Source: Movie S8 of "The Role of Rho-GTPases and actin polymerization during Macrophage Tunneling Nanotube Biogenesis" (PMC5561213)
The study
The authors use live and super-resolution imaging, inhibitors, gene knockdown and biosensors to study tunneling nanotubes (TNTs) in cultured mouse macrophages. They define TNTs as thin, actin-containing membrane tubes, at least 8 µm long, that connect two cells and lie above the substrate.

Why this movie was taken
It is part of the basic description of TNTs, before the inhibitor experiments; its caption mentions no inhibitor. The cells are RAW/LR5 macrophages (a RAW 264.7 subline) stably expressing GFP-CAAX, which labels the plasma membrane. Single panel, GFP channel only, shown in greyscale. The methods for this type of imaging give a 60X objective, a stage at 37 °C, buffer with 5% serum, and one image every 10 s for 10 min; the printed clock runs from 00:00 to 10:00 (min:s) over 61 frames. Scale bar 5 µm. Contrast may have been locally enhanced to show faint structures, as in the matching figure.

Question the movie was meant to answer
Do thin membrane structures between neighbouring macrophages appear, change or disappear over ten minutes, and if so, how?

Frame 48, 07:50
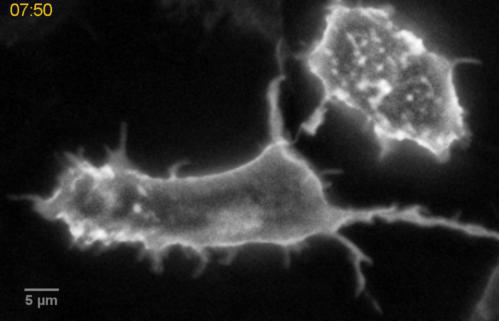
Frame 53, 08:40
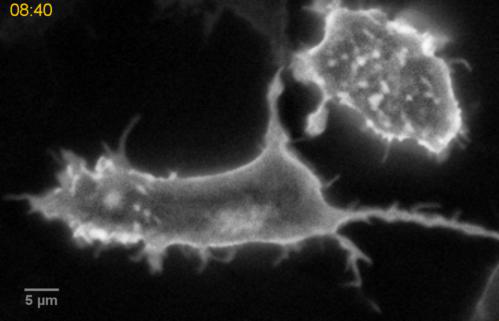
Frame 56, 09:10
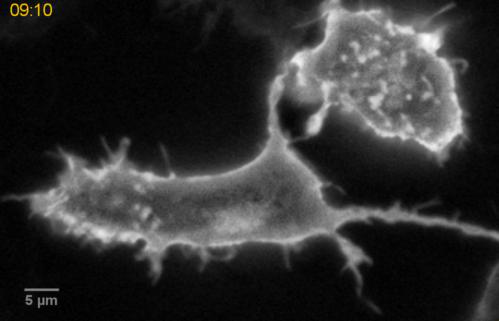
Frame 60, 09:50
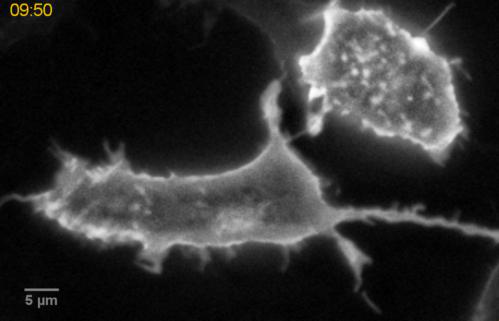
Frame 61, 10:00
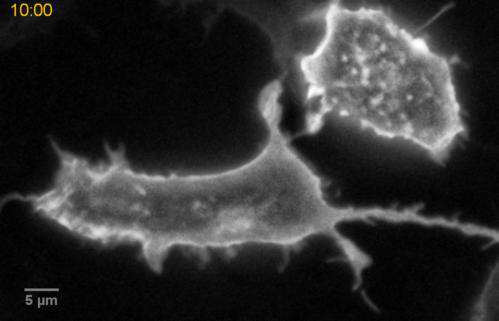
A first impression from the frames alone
The bridge may change owner: the neighbour's finger draws back into a bulb and a dim thread, possibly from the elongated cell, completes the link. Seen: the streak across the older process's root fades at 08:00-08:20, the strand beyond the swelling nearly vanishes at 08:20, and a thread is distinct again from 09:00 to 10:00. The bulb is bright like the neighbour, whereas the thread is dim like the elongated cell's fine filopodia. Inference: the final link could be two protrusions meeting end to side, not one continuous tube built by the neighbour. A thin stretch of the original finger would also look dim, because a thin tube holds less membrane in focus.

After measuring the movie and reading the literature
Retracting cell finger stays tied by thin thread
In one pair of macrophages, a finger that one cell had attached to the other draws back into a bright blob tied by a faint thread; the thread dims for about a minute and recovers, and nothing measured shows that the other cell rebuilt it, though a brief break cannot be ruled out.

The tests that would settle who owns the thread (two membrane colours, 3D imaging, electron microscopy) cannot be run on this movie, and one continuity test came out against me: a ridge test on S8 found no continuous link in frames 49-54. It also failed where the thread is plain, so I give it little weight. Everything below rests on one event in one cell pair.

One macrophage sends a finger to an elongated neighbour, attaches, and later starts to withdraw it. The first reader proposed that the finger becomes a bulb and that a thread from the other cell completes the link.

The visible events are real. The finger shortens into a bright bulb, the streak across the older process's root is gone by 08:20-08:30, and the remaining strand is faintest at 08:20 and clearer from 09:00.

The order of events does not favour a change of owner. The outer link was already dimming before the dip: its weakest grey level falls overall from 64 at frame 37 to 35 at frame 49, while it is visibly one piece with the finger. The thread is not a late arrival.

Movie S9, the DMSO control, is the same cells at the same time points (correlation about 0.9). It is no repeat, but a useful check, because S8 had local contrast enhancement. In S9 the link beats the best detour in 14 of 14 frames from 48 to 61, narrowly at frame 51 (2.5 against 0.1). In S8 the pixels beside the bulb at that frame are at background. A brief break is not excluded; none is shown. Whole-field focus and brightness are steady; local tilt is untested.

The brightness argument fails. In S9 the neighbour's own free finger peaks at 22-27, the elongated cell's filopodium runs about 8-20 along its shaft and the final thread 15-21. Any thin protrusion here is dim.

Hints for the reader's side remain: in frames 50-54 the weakest point is towards the bulb, and the outer segment was dimmer than the free finger at frames 26-30, before brightening by 34-40. No tip growing out of the elongated cell was seen.

I favour retraction of a finger still held at its far end (about 65%); the holding, tension and single membrane are inferred. Held filopodia are known to buckle and pull, and links of tubes from both cells are known. Fig. 3a stops at 06:20; Fig. 4a shows the swollen finger at 480 s without comment. None of 4 independent movies repeats it.

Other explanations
R1. Break and re-bridging by a thread from the elongated cell (the first reader's reading), about 12%. For: weakest point 0.65-0.79 of the way from the corner in f50-54 and fading away from the corner at f51; no S8 ridge in f49-54; root streak gone by f51-52. Against: the thread existed and was dim before the dip; no free tip or outward growth seen at 10 s sampling; S9 link above the detour in 14 of 14 frames, narrowly at f51.

R2. The outer segment belonged to the elongated cell from first contact, with finger and a short spike overlapping since about f20-24, about 18%. For: a lasting kink from about f20, dimmer outer segment at f26-30, later thread-bulb boundary in about the same place. Against: the finger's tip itself reaches the cell edge at f17-19, no spike is seen growing to meet it, and the outer segment brightens again by f34-40. Dimness does not discriminate: in S9 the neighbour's free finger peaks at 22-27, the elongated cell's filopodium runs roughly 8-20 along its shaft (to 27 nearest the cell, f45-48), the final thread 15-21.

R3. The dip is only local tilt or defocus of a raised thread, about 5% as the whole story; it may contribute to the abrupt f54-55 recovery. Whole-field focus is excluded.

R4. Display artefact: rejected, since the less processed S9 rendering shows the same dip.

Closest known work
Nearest opened: PMC8960877 (passages): filopodia and extracted tethers buckle, coil, shorten and pull when the tip is held. Same: kinked shortening of a held protrusion. Differs: bead or matrix hold and actin label; no cell-cell bridge. Left as new: only that one nascent macrophage bridge shows a bulb and dim thread while shortening, a single unrepeated example.
PMC5561213 (source, opened): same event up to attachment; later bulb and thread not described.
PMC6341166 (opened, passages): one TNT by light can be several tubes with tips from opposite cells, joined by N-cadherin threads, open- or close-ended. Same: two-owner links are a known possibility. Differs: neuronal cells, EM, no time course.
PMC13105407 (opened, passages): review stating the bundle picture and cadherin role.
PMC13232226 (opened, passages; preprint): proposes one-sided protrusion then fusion, with microtubules from both cells.
PMC6750930 and PMC11900186 (abstract openings only): macrophage filopodia leave membrane fragments on retraction; retraction fibres bulge under membrane tension.
PMC8967236 (close-ended TNTs by mechanical deformation): tried, not in the open collection, unread.

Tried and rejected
Shortest-path trace in S8 strayed along the cell edge in f50-53; only its clean frames are used. S8 maximin ridge test: unreliable near halos and merged masks, but its f49-54 result is against continuity and is reported. Ownership from dimness: rejected, since S8 is CLAHE-processed and in S9 both cells' fine protrusions overlap in brightness. S9 as an independent repeat: rejected, same recording. Whole-field gain, bleach or focus change: rejected. DIC did not resolve the thread. No calls were left for a further continuity test.

